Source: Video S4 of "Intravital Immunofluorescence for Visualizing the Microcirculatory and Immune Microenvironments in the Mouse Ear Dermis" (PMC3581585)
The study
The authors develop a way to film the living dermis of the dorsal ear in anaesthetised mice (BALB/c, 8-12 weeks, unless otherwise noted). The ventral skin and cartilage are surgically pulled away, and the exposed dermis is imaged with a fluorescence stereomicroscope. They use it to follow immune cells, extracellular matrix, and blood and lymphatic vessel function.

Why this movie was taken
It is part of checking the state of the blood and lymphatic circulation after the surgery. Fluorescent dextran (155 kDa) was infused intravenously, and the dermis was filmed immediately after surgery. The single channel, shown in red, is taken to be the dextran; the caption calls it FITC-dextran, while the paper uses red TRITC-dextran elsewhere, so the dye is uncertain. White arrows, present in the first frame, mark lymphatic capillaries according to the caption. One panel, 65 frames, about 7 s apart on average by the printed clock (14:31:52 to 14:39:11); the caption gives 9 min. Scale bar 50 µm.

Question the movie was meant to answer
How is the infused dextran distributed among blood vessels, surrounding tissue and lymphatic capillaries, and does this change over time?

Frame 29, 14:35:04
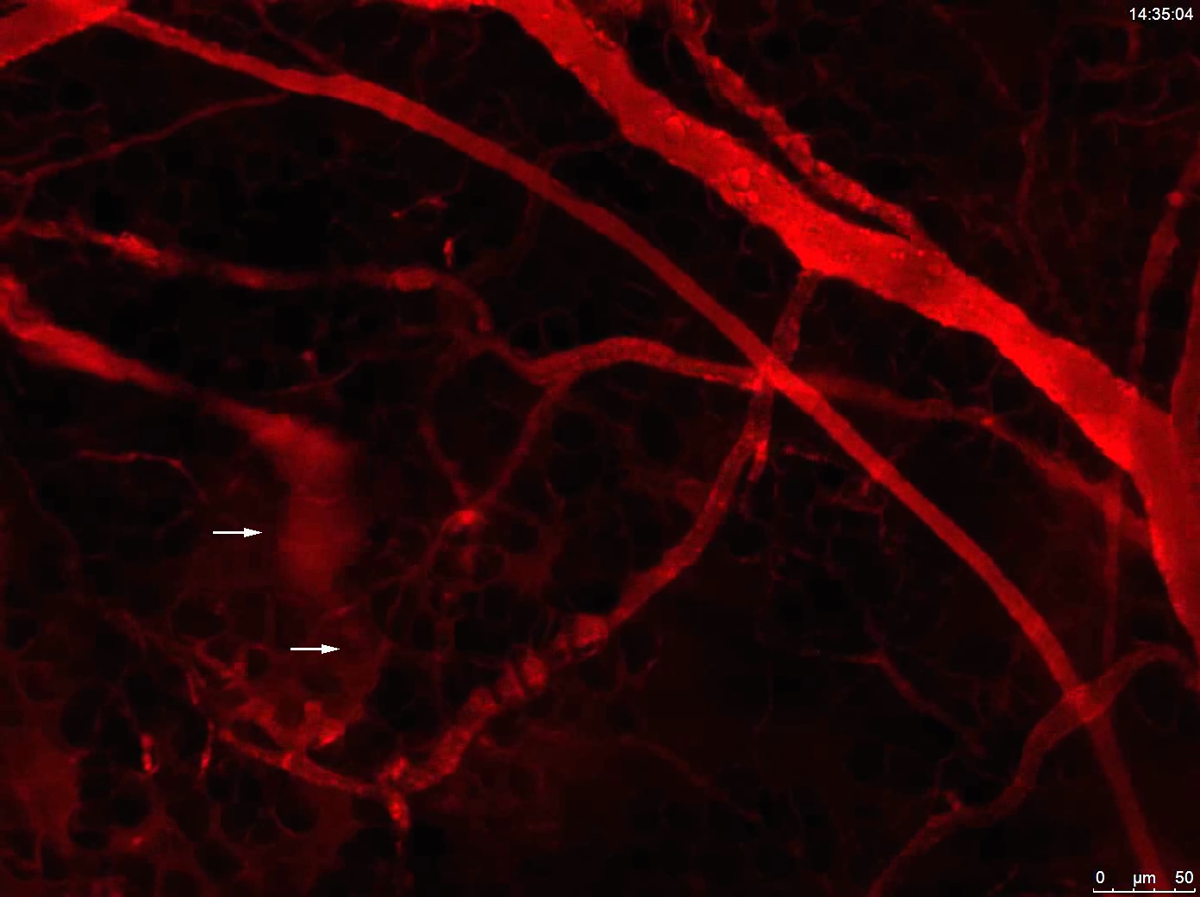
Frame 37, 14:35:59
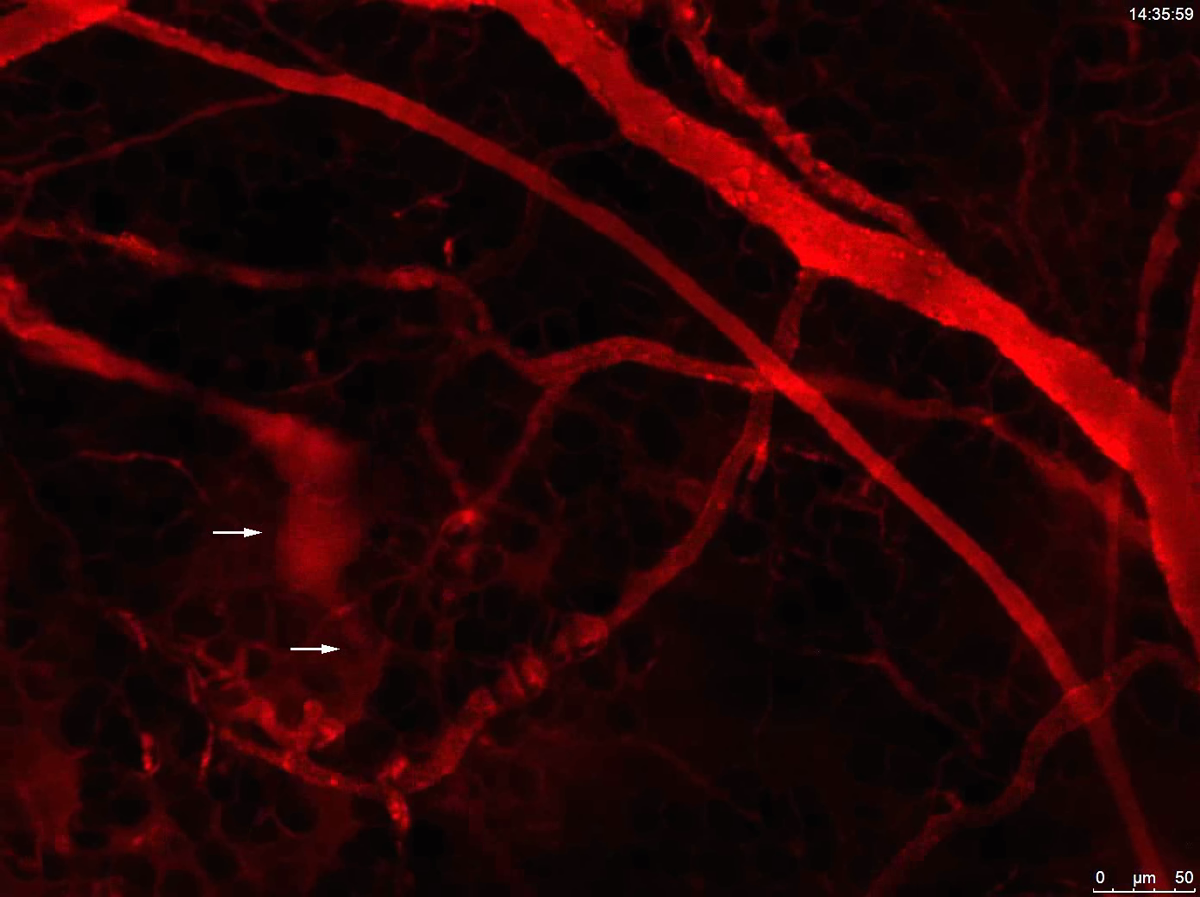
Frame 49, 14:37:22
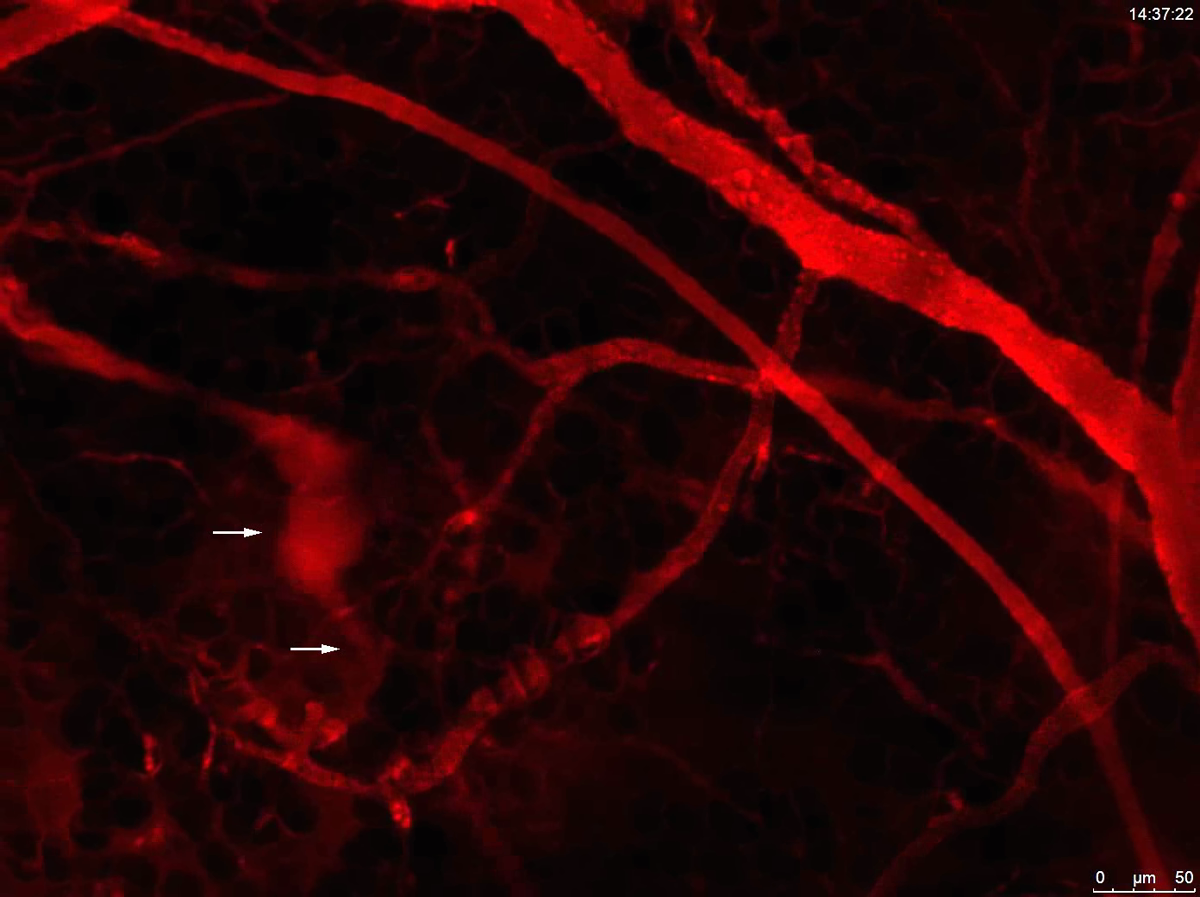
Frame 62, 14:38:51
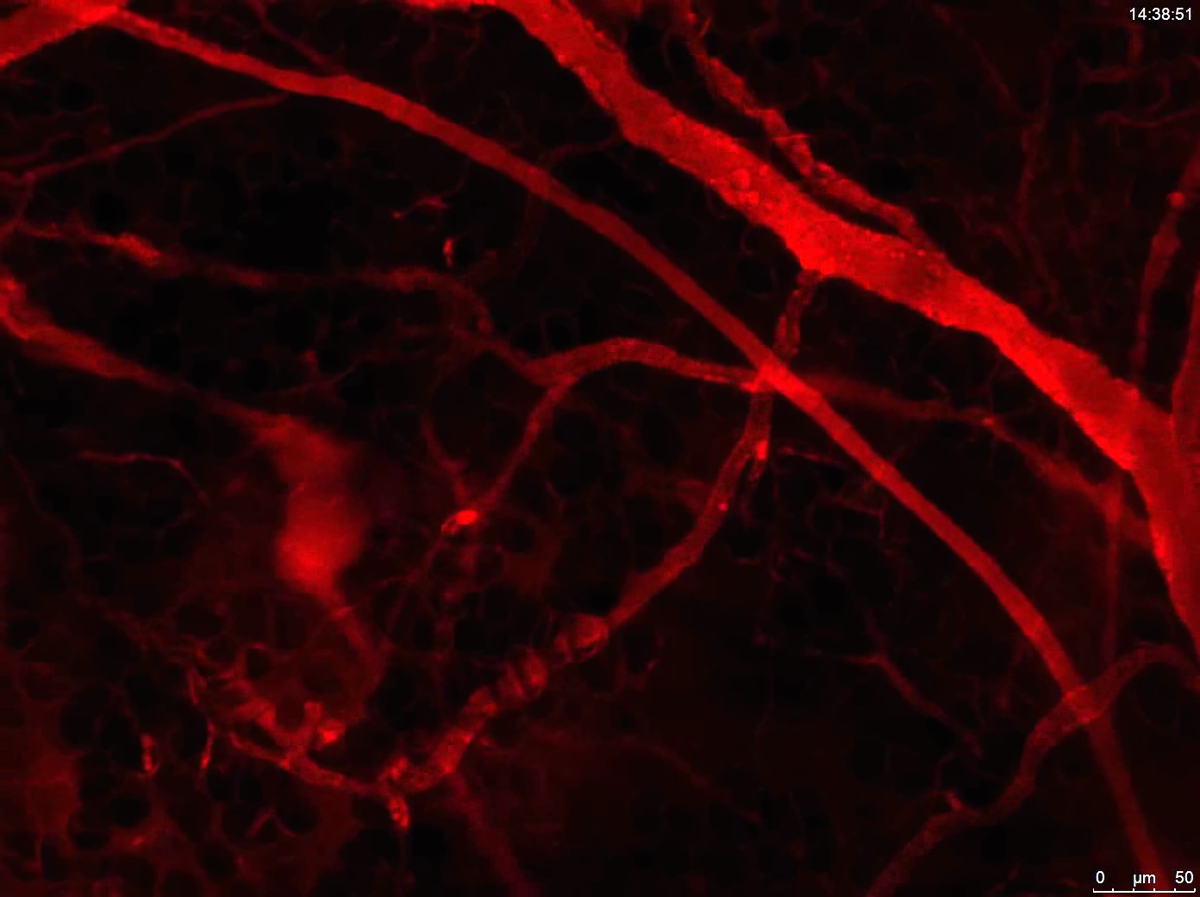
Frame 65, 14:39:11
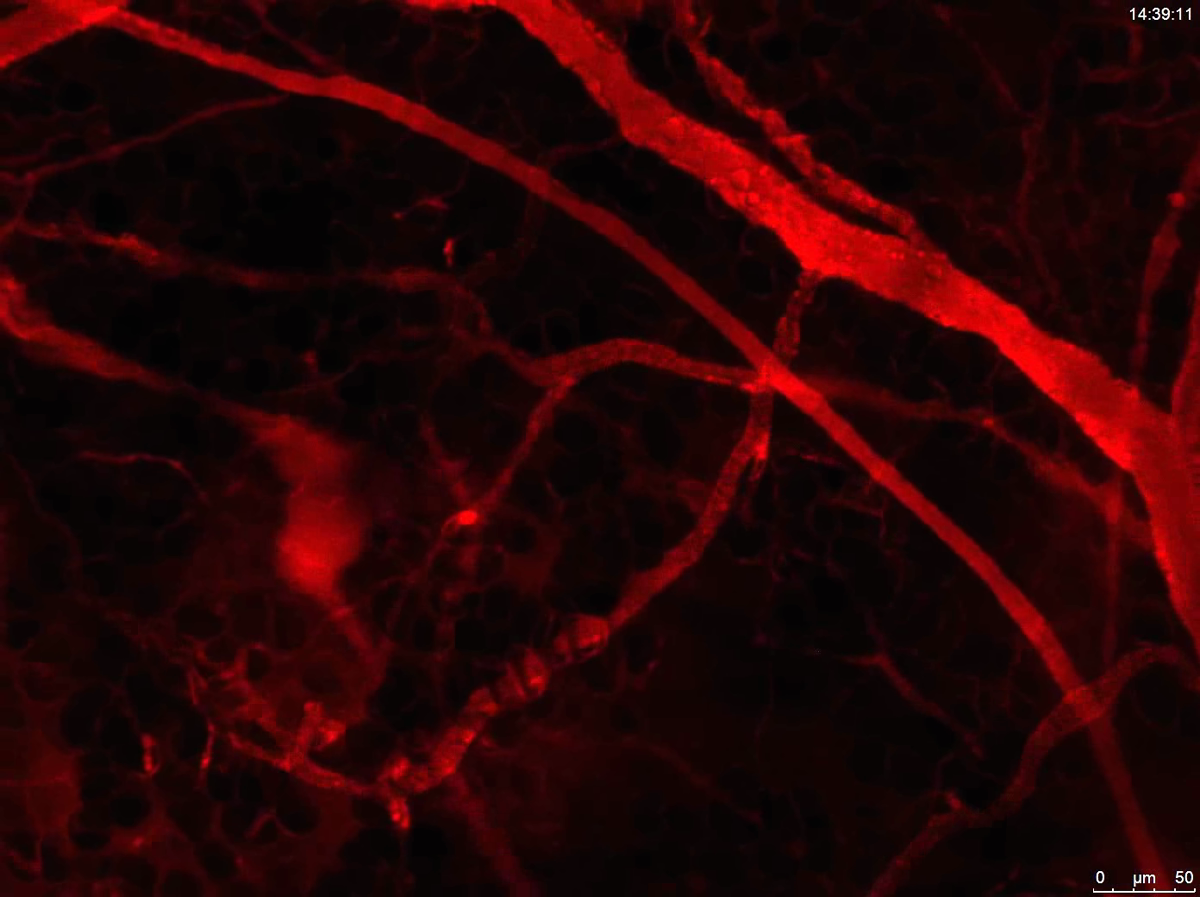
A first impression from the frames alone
The lower pocket of the lymphatic ends brighter than the vessel that visibly feeds it. Early on, dextran signal falls along the path, from feeder to bend to lower column. The order later reverses: in the kymograph the part above the waist peaks around the middle of the movie and fades, while the part below keeps rising and becomes the strongest stretch on the line. Passive inflow alone cannot raise concentration above the highest value supplied. A thicker or better-focused lumen is the simplest explanation. The alternatives are water leaving through the wall while the macromolecule is retained, or a second unseen inlet. Diffusion argues for geometry: by a Stokes-Einstein estimate, free dextran of this size diffuses at some tens of µm²/s, so a difference within a continuous lumen about 30 µm wide should even out within roughly a minute unless something maintains it.

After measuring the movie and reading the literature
A slow dye pulse fills a lymphatic pocket
In one filmed skin lymphatic, the lower pocket ends brighter than the vessel feeding it mainly because a slow wave of dye arrives there while the supply behind is already fading, and probably also because that stretch looks brighter for its depth or focus; real concentration of the dye is neither shown nor excluded.

What cannot be shown comes first: lumen depth is unknown, there is one dye, and this is one column in one movie. Brightness here is not concentration.

The reversal itself is real (1 of 1 column). Dextran enters a lymphatic at the left, turns a bend and descends through a waisted column. Early on brightness falls along that path; by the end the lower pocket is brightest (feeder 98, upper column 107, pocket 198). The pocket is unsaturated and the crossing survives a range of display gammas.

What the first reader left out is time. The feeder peaks at about frames 21-28, then loses roughly 40% at unchanged width. Peaks follow downstream: bend at frames 35-40, waist at 46-48, pocket at the end. Comparing pocket and feeder at one instant therefore compares the crest of a slow wave with its tail. Against the feeder's own earlier maximum, the pocket ends only about 10% higher. It is also open: a thin segment beyond it fills.

A pulse alone is not enough. The pocket rises while the column above fades, and passive models need 2-3 times more light per unit of dye there. This is plausible: a widefield image sums over depth, the paper concedes no optical sectioning, and one feeder reads 177, 27 and 140 along its length at one time. Inside the pocket a narrower row outshines a wider one 20 µm away. With the reader's diffusion estimate this favours optical depth or focus, by inference.

Several measurements go against a tidy story. Models trained on the first 40 frames underpredict the final pocket (150 vs 172; 135 vs 177). A control shows this misfit is not special to the pocket: predicted from the neighbour just upstream, the shortfall is 4-22% at the bend and upper column, -1 to 8% through the pocket, and reversed (-18%) just below. So it neither validates passive flow nor supports local concentration. Nearby capillaries lose 19-27% of their contrast and one vessel spot brightens by half, so focus or tilt may contribute. Partial trapping or water loss is not excluded. A second inlet is unlikely because the pocket never leads its upstream neighbour.

The source paper uses this movie only to show that leaked dextran is collected. Its Fig. 1d shows similar swellings and dim stretches; Figs S1-S3 add no dextran filling. The other dextran movie has no apparent filling lymphatic. Searches found no report of this reversal, but a delayed pulse in a vessel of uneven optical depth is ordinary tracer behaviour.

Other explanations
1. Focus or tilt drift, lumen deepening or display scaling making much of the reversal, about 10%. For: nearby capillaries lose 19-27% contrast, one vessel spot brightens 48%, pocket profile steepens. Against: ordered curves over 180 µm, flat distant controls, pocket width constant near 59 px, crossing robust to gamma.
2. True concentration (water leaves, dextran retained), about 8%. For: pocket slightly exceeds every earlier centreline value upstream; early-trained fits fall short; the segment just below receives less than its neighbour predicts. Against: no special excess inside the pocket in the neighbour test; smooth pulse ordering; large static brightness variation along the vessel. Not excluded: one dye, no depth.
3. Second unseen inlet at the pocket, about 7%. For: out-of-focus lymphatics may join; the left frame edge has its own time course. Against: the pocket never leads its upstream neighbour at half-rise or peak.
4. Trapping below a valve at the waist (accumulation without outflow), about 5%. For: a transverse line and waist near y=500; overprediction just below the pocket. Against: pure integration fits worse (R2 0.935 vs 0.998; held-out 235-257 vs 172), and dye passes on. Partial trapping remains possible.

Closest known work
Nearest opened: PMC3581585 (source): same vessel and movie, reports collection of dextran; does not analyse timing or local brightness. What is left as new is only the timing: a moving crest with delayed fall behind it, in one vessel.
PMC3978193 (opened, passages only): mouse ear dermal lymphatics imaged by stereomicroscope with 150 kDa TRITC-dextran after intradermal injection; drainage, occlusion and leakage; no pulse or pocket brightness in passages read.
PMC8491776 (opened, passages only): isolated mouse collecting lymphatics, permeability falls as solute size rises; makes retention of a large dextran plausible, but ex vivo and not concentration along a vessel.
PMC4785392 (abstract listing only, not opened): near-infrared tracer for collector contraction and valves; a different question.
Eight searches gave no report of this specific reversal; coverage is titles and abstracts only.

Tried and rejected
- Saturation, duplicate frames, global intensity change: not the cause.
- Dead-end pocket: rejected, dye fills the segment below.
- Pure accumulation of upper-column signal: poorer fit and held-out prediction.
- Pocket brighter because wider in projection: rejected, the brightest row is narrower.
- Equal brightness per concentration above and below the waist: rejected within the passive compartment model.
- Constant within-pocket profile as proof of geometry: failed; top/centre ratio drifts 0.98 to 0.64.
- Held-out prediction as proof of passive flow: failed, early-trained fits underpredict.
- That shortfall as evidence for concentration in the pocket: not supported, it is as large or larger upstream.
- Steady focus: not established.
- Threshold arrival times: not used, broad low-level rise and blur make them insensitive.
- Halo right of the bend rises 13 to 34: leak, side branch and blur not separated.

